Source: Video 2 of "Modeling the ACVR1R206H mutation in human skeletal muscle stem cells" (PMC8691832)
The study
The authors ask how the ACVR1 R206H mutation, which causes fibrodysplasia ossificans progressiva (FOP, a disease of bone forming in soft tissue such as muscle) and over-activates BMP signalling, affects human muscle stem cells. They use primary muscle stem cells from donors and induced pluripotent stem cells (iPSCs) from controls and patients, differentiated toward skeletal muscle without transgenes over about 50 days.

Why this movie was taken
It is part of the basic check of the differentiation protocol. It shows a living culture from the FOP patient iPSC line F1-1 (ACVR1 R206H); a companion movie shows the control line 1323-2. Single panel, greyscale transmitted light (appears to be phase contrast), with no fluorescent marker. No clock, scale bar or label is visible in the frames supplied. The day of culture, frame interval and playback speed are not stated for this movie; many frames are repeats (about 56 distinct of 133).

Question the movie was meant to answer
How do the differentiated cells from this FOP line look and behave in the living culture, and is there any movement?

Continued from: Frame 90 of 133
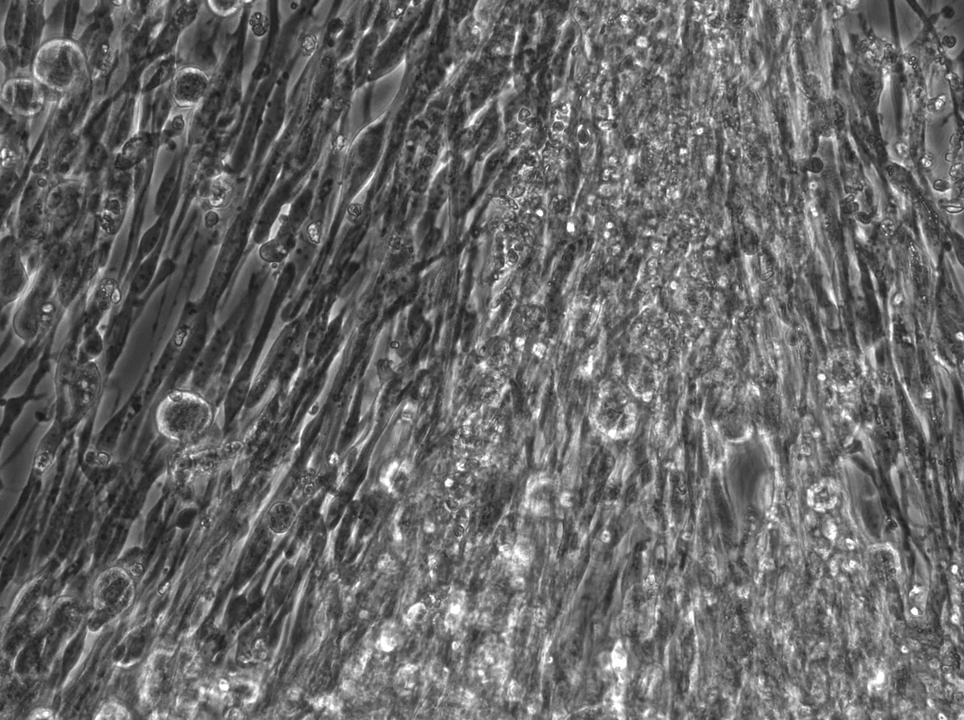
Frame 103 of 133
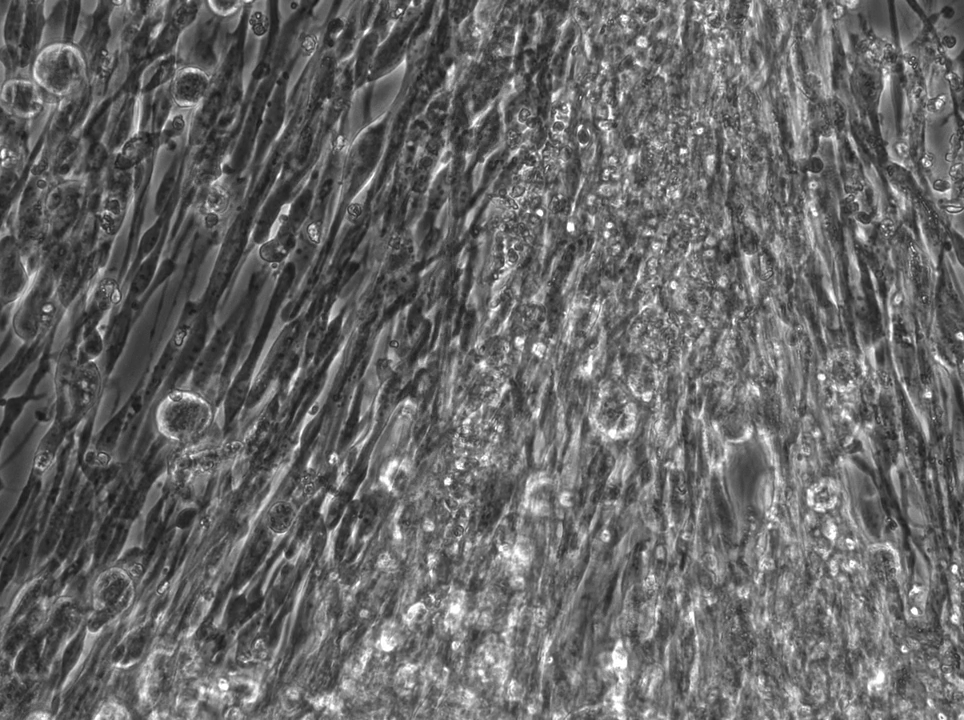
The sphere site pulls furthest in this interval and then partly relaxes. The largest sphere moves on at first, to about a fifth of its diameter from rest, then slips back by more than half of that within the interval. The strands beneath return with it. Two out-and-back cycles, the second larger and longer, fit a myotube reactivated before it fully relaxed.

Other strands run on their own timing. The far-side strand relaxes while the sphere is at its furthest, then shortens again, so the two sites are not locked together. The strand beside the original one makes a second brief movement and recovers. A region within the dense band twitches for one exposure. At the end, a long strand along the band's near edge contracts strongly, its upper and lower parts drawn toward each other.

The original strand gives back more length. Its granular body creeps about a quarter of its diameter further from the refractile sphere, taking the second dark round cell with it, and nearly touches the fixed one. This slow recovery fits gradual loss of tension better than a twitch.

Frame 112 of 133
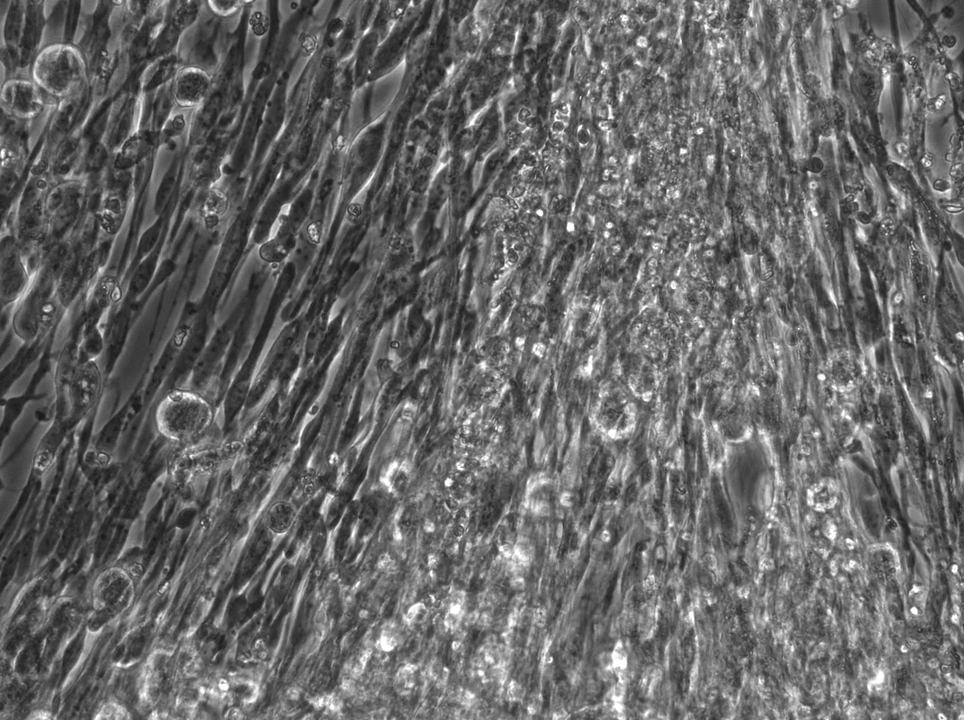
Relaxation now dominates, but one strand still contracts, so the layer is not at rest. The strand along the near edge of the dense band returns most of the way in the first exposure and is nearly at its starting position by the end, a brief full contraction. The far-side strand stays short at first, then loses about half its shortening. The strand beside the original one moves along its length for the third time, at the same spacing as between its first two movements. Three evenly spaced beats suggest rhythmic firing of that myotube, although three is few.

The original strand keeps slowly letting go. Its granular body moves about a tenth to a fifth of its diameter further from the refractile sphere and now meets the fixed dark round cell behind it. This gradual slowing looks like a stretchy fibre and its attachments settling as residual tension fades, though passive sliding of the body along the strand would look much the same. The largest sphere stays close to its returned position, so that site does not contract again.

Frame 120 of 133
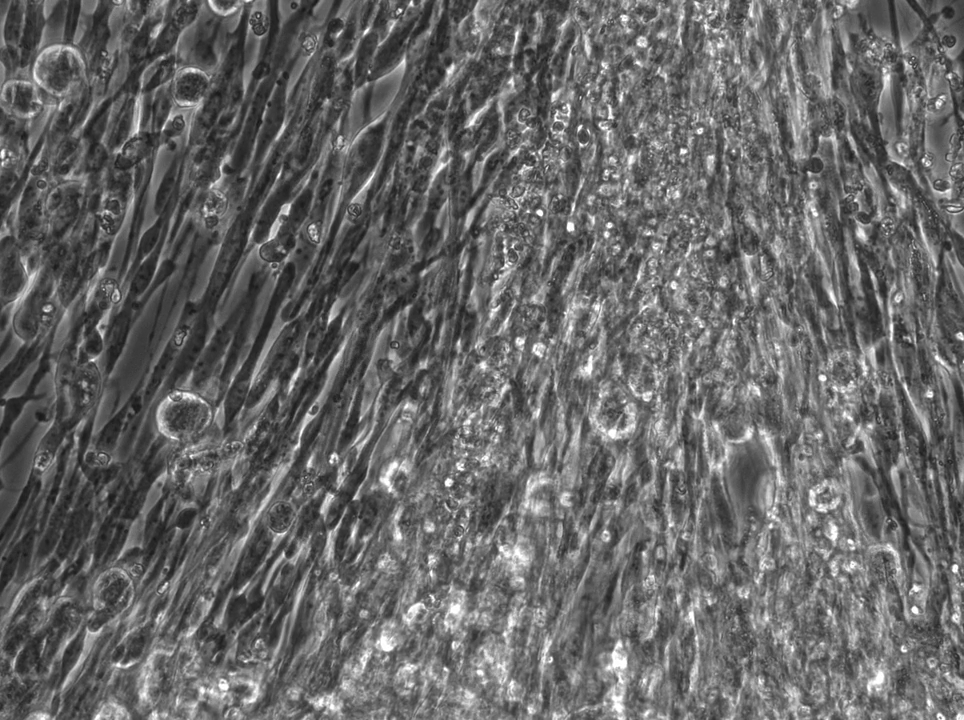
New contractions arise in two further places while earlier ones end. In the aligned sheet close to the dense band, a long strand shortens: its upper part moves down its axis and its lower part moves up, then both largely return in the next exposure. Inward movement at both ends followed by quick recovery is what a single twitch of an anchored myotube should look like.

As that strand relaxes, a broad patch on the far flank of the dense band is pulled sideways. A bright, lobed body embedded there shifts by under a tenth of its diameter toward a neighbouring gap, and many cells around it move together. The coordinated shift of the whole patch fits a contracting fibre buried within it better than settling of one loose cell. It has not yet returned, so relaxation there is still to be shown.

The far-side strand has returned to its relaxed length, and the strand beside the original one recovers from its third movement. The original strand barely changes: its granular body now overlaps the fixed dark round cell. The largest sphere keeps its position.

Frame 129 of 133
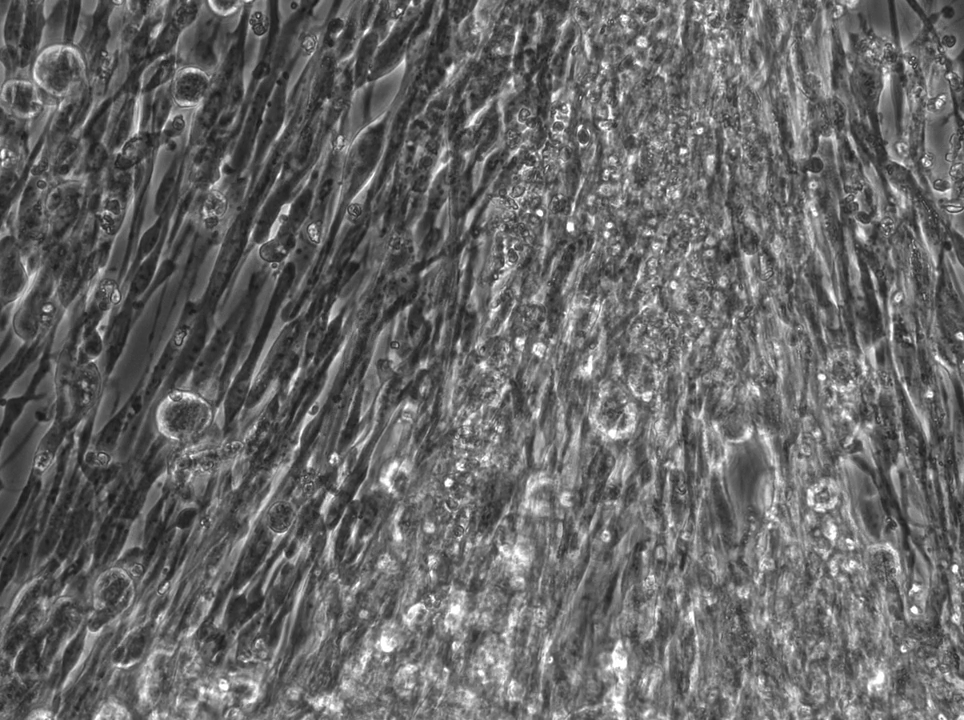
The culture is still contracting locally as the movie ends. The strand in the aligned sheet near the dense band shortens a second time, its two ends again drawn inward, then partly relaxes. A repeat so soon after its first twitch fits spontaneous firing of one myotube. The patch on the far flank of the dense band returns most of the way, carrying the lobed body back, so it has completed an out-and-back cycle and now counts as probably contractile.

The original strand has almost reached a stable length: its granular body creeps only marginally further from the refractile sphere, as expected of passive settling. The sphere site and the far-side strand stay quiet.

Brief, reversible shortening at different times in different strands is strong evidence for spontaneously contracting myotubes in this ACVR1 R206H culture. Similar spontaneous contraction is reported for striated human iPSC-derived myotubes (PMC4672046). Striations and calcium are not visible here, and this movie alone cannot show whether the mutation alters contraction.

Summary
These FOP iPSC-derived cells form an aligned, muscle-like layer in which several strands shorten and relax independently. The movie contains about 31 distinct exposures; the other frames repeat them. Between frames 1 and 48 one strand drew a granular body about three and a half diameters toward a refractile sphere, mostly with falling speed and one renewed pull near frame 30. Strands behind it recoiled slightly the other way at the start. From frame 60 it slowly gave back about a quarter of that travel, so a partly detached, retracting myotube fits better than a twitch. Elsewhere, strands made small, reversible movements. A strand beyond the dense band shortened and relaxed four times (starting near frames 35, 69, 86 and 99). The sphere site moved at 69 and 86–95, a strand beside the original one at 78, 95 and 112, a strand along the band's near edge at 103, and one in the nearby sheet at 116 and 125. The dense band also twitched, most clearly at 120. At any step most of the field held still, so force stayed local.

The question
The movie answers this well for movement and partly for identity. It shows long, parallel, spindle- to strap-shaped cells beside a dense multilayered band (frame 1), and spontaneous-looking contractions at many sites. The best evidence is strands whose two ends move inward and then back (frames 35 and 56, 103 and 108, 116 and 120), because drift or rolling of loose cells cannot produce this. The large displacement of the granular body is conspicuous but is the weaker evidence for a twitch. Fusion, striations and calcium remain unseen, and without a frame interval no rate can be given. The companion control film (1323-2) also shows local, strand-shaped contractions. With one field per line, neither supports a claim about an effect of ACVR1 R206H.

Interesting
First, the original strand moved far and recovered only partly, while tissue behind it recoiled the other way. Adhesions or a cell junction may have failed under contractile load, leaving a retracting myotube. I am moderately confident of lasting displacement, less so of the cause. Timed imaging of adhesion and membrane-integrity markers, with and without a myosin inhibitor, would test it.

Second, the strands kept different timing: the one beside the original moved at three evenly spaced times, while the far-side strand held each contraction for several exposures. The sphere site and far-side strand began together twice (frames 69 and 86) yet parted at 95. This suggests separately excited myotubes with different relaxation. Confidence is good for the different timing, low for the excitation. Calcium imaging with sodium-channel block, then field stimulation to see whether all respond, would test this.

Third, thin dark processes lie in the space the granular body left, visible from about frame 5 onward. They could be retraction fibres drawn out behind the strand, which might help pull it back, or neighbouring cells uncovered as it moved away. Confidence is low. Membrane and actin labels, followed by cutting a thread with a laser to look for recoil, would distinguish these.

